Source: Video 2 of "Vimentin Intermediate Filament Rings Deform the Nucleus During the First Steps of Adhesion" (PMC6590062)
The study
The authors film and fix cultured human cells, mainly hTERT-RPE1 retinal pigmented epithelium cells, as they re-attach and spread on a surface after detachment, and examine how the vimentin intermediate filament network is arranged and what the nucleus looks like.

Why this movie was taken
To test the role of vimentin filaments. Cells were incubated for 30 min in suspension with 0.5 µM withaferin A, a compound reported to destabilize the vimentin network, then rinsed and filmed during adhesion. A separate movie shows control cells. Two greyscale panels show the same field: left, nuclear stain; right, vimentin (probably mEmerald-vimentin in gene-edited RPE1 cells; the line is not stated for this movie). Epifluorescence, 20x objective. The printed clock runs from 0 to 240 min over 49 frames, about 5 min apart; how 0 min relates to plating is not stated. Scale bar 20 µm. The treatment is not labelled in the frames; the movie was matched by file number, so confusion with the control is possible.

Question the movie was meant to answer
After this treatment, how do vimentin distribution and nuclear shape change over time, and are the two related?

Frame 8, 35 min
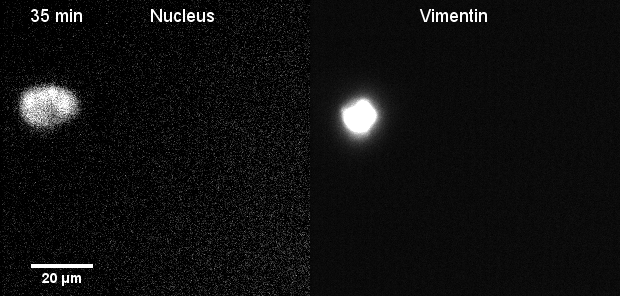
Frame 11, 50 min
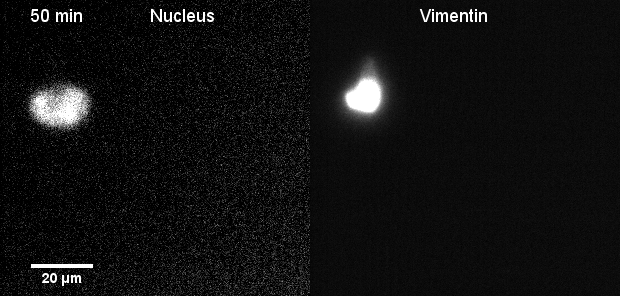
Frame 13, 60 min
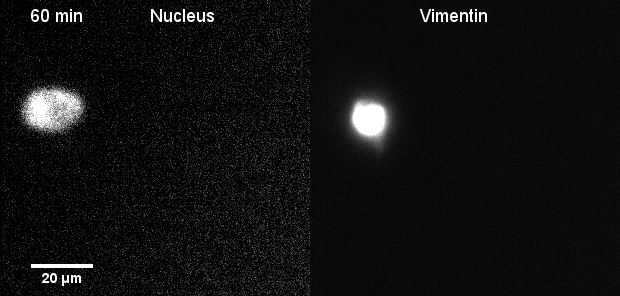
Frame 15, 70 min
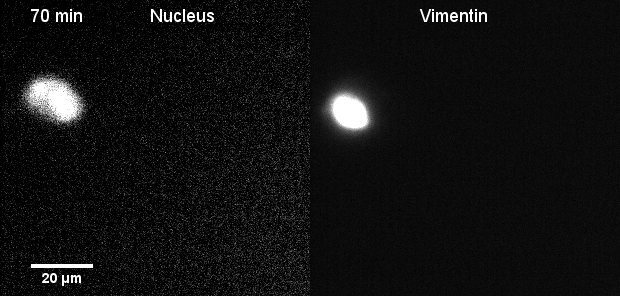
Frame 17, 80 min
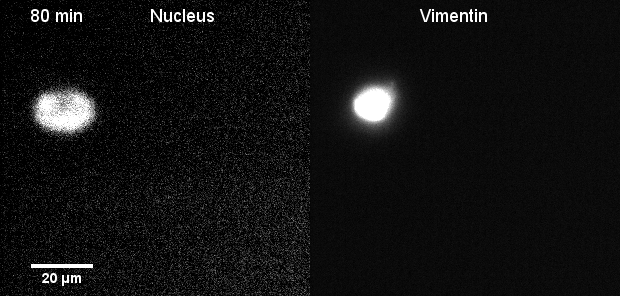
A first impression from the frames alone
Nuclear hollow follows vimentin around a nuclear outline that barely turns. Seen: the mass lies beside a long side at 40 min, an end at 45 min and the opposite long side at 50 min, and is again near an end at 75 min, while the nuclear long axis keeps within about 30 degrees from 35 to 80 min. Dim chromatin, arching or a notch stays next to the mass. A simple flattened cup turning rigidly should usually keep its long axis across the direction of its contents, which fails at 45 and 75 min. Inference: vimentin may slide over a soft nucleus and carry a travelling dent, which would make the dent rapidly reversible. A three-axis rigid nucleus tumbling out of plane remains possible, and overlap with the thin part of the nucleus could mimic following.

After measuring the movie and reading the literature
Vimentin ball and nuclear hollow circle together
In one re-attaching cell, a ball of vimentin and the dim hollow beside it went clockwise around the nucleus about twice in 70 minutes while the nuclear outline at first hardly turned, but the images cannot say whether the ball slid over a soft nucleus or the two tumbled together in three dimensions.

The deciding test, following chromatin landmarks in 3D, cannot be run on this movie. The claim rests on one cell: 1 of 1 trackable here and 0 of 2 measured control cells.

What moves. In this cell, filmed from 75 min after plating, a compact vimentin ball overlaps one side of the nucleus. Between 35 and 105 min it circles the nucleus clockwise on screen, 2.2 turns, with 14 of 14 steps in the same sense. From 35 to 80 min the nuclear long axis stays within about 30° while the ball passes both long sides and both ends; from 85 min the axis turns as well. The first reader's observation is correct with that limit.

Is the hollow real? The nucleus is dimmer under the ball than opposite in 15 of 15 frames, and the ball's position is darkest or second darkest of 24 in 13 of 15; the two misses, at 45 and 75 min, are end-on positions that matter to the argument. Overlap with a thin rim would not give this one-sidedness. Clipping is heavy.

Does a dent travel through the nucleus? Not settled. An axisymmetric cup turning rigidly fails (0.067), as the first reader argued. A three-axis notched body turning freely succeeds (0.036-0.039), as does a sliding dent (0.037-0.040), and both fail on shuffled pairings. The reader's own refutation, a rigid shape that fits, is met only with free rotation. When smooth motion is required, sliding is slightly better, 0.042 against 0.048, about two standard errors, in 12 of 22 frames.

Other cells. Neither control cell circles. In one, the axis is fixed while the mass drifts by about 120°, which favours independent vimentin movement; but there the dim side faces the mass in only 18 of 46 frames. In the other it does so in 32 of 49. I lean to joint turning (45%) over sliding (30%), with a mixture at 20%; this is a judgement. Cause, whole-cell rolling and any role of withaferin A are untested.

Source and literature. The paper shows knots, nuclear deformation and a sliding ring with an aligned deformation, but no circling knot. Clockwise nuclear rotation is known in isolated Caco-2 cells, and vimentin at nuclear concavities in cancer cells. What is left as new is the circling ball with its hollow, in one cell. The search covered open papers only.

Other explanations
1. Vimentin slides over a soft nucleus with a travelling dent (about 30%). For: axis fixed at 35-80 min while the mass passes both ends; slight edge with smoothness; it also passes its own shuffle control (real 0.039, shuffled mean 0.079, minimum 0.068); control cell with moving mass and fixed axis. Against: edge about 2 SE with simplified shapes and a non-exhaustive search; the dim side does not follow the mass in that control cell once it is far from the centre.
2. Mixture of turning and slippage or deformation (about 20%). Not separable here.
3. Axisymmetric cup turning rigidly (under 3%): after refinement over 304 shapes the loss is 0.067, and 0.109 and 0.105 at frames 10 and 16, against 0.045-0.049 and 0.025-0.038 for the three-axis body. The first reader's argument against a simple cup stands.
4. Thin-edge overlap without a real hollow (under 5%): a symmetric nucleus would show no dim side in the opposite-side and 24-position tests. Optical effects of the mass are not formally excluded.
5. Aliasing: possible in frames 1-8; unlikely in 8-22, where every step is 112° or less in one sense.

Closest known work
PMC6590062 (source, opened): nearest. Same: vimentin knot beside a deformed nucleus, and a deformation that follows a sliding ring. Differs: thin ring over hours, not a ball circling twice in 70 min.
PMC12387757 (passages opened): nuclei of singly isolated Caco-2 cells rotate clockwise with the cytoplasm, driven by dorsal concentric actomyosin. Same: sustained one-way intracellular rotation. Differs: nuclear texture tracked, no vimentin ball or hollow in the passages read.
PMC11647624 (passages opened): vimentin accumulates at nuclear concavities in MDA-MB-231 cells and its depletion restores shape; no moving dent in the passages read.
PMC7590159 (passages opened): grooves co-aligned with vimentin in 3T3 cells; no travelling dent in the passages read.
PMC3376126 (passages opened): withaferin A gathers vimentin into a perinuclear aggregate; no circling in the passages read.
Left as new: multi-lap circling of a vimentin ball with its nuclear hollow, in one cell.

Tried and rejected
Axisymmetric rigid cup: poor fit even after refinement. Thin-edge overlap: rejected. Lab-frame motion to identify the mover: step correlations near zero (-0.19 to 0.11), uninformative. Free per-frame fits: do not discriminate. Direction of motion in frames 1-8: ambiguous. Using the bright control cell as evidence of co-turning at 90-190 min: weakened, because the mass passes within 1 µm of the nuclear centre at 145-155 min, where its direction is meaningless. Chromatin landmark tracking: not attempted, images clipped and noisy.

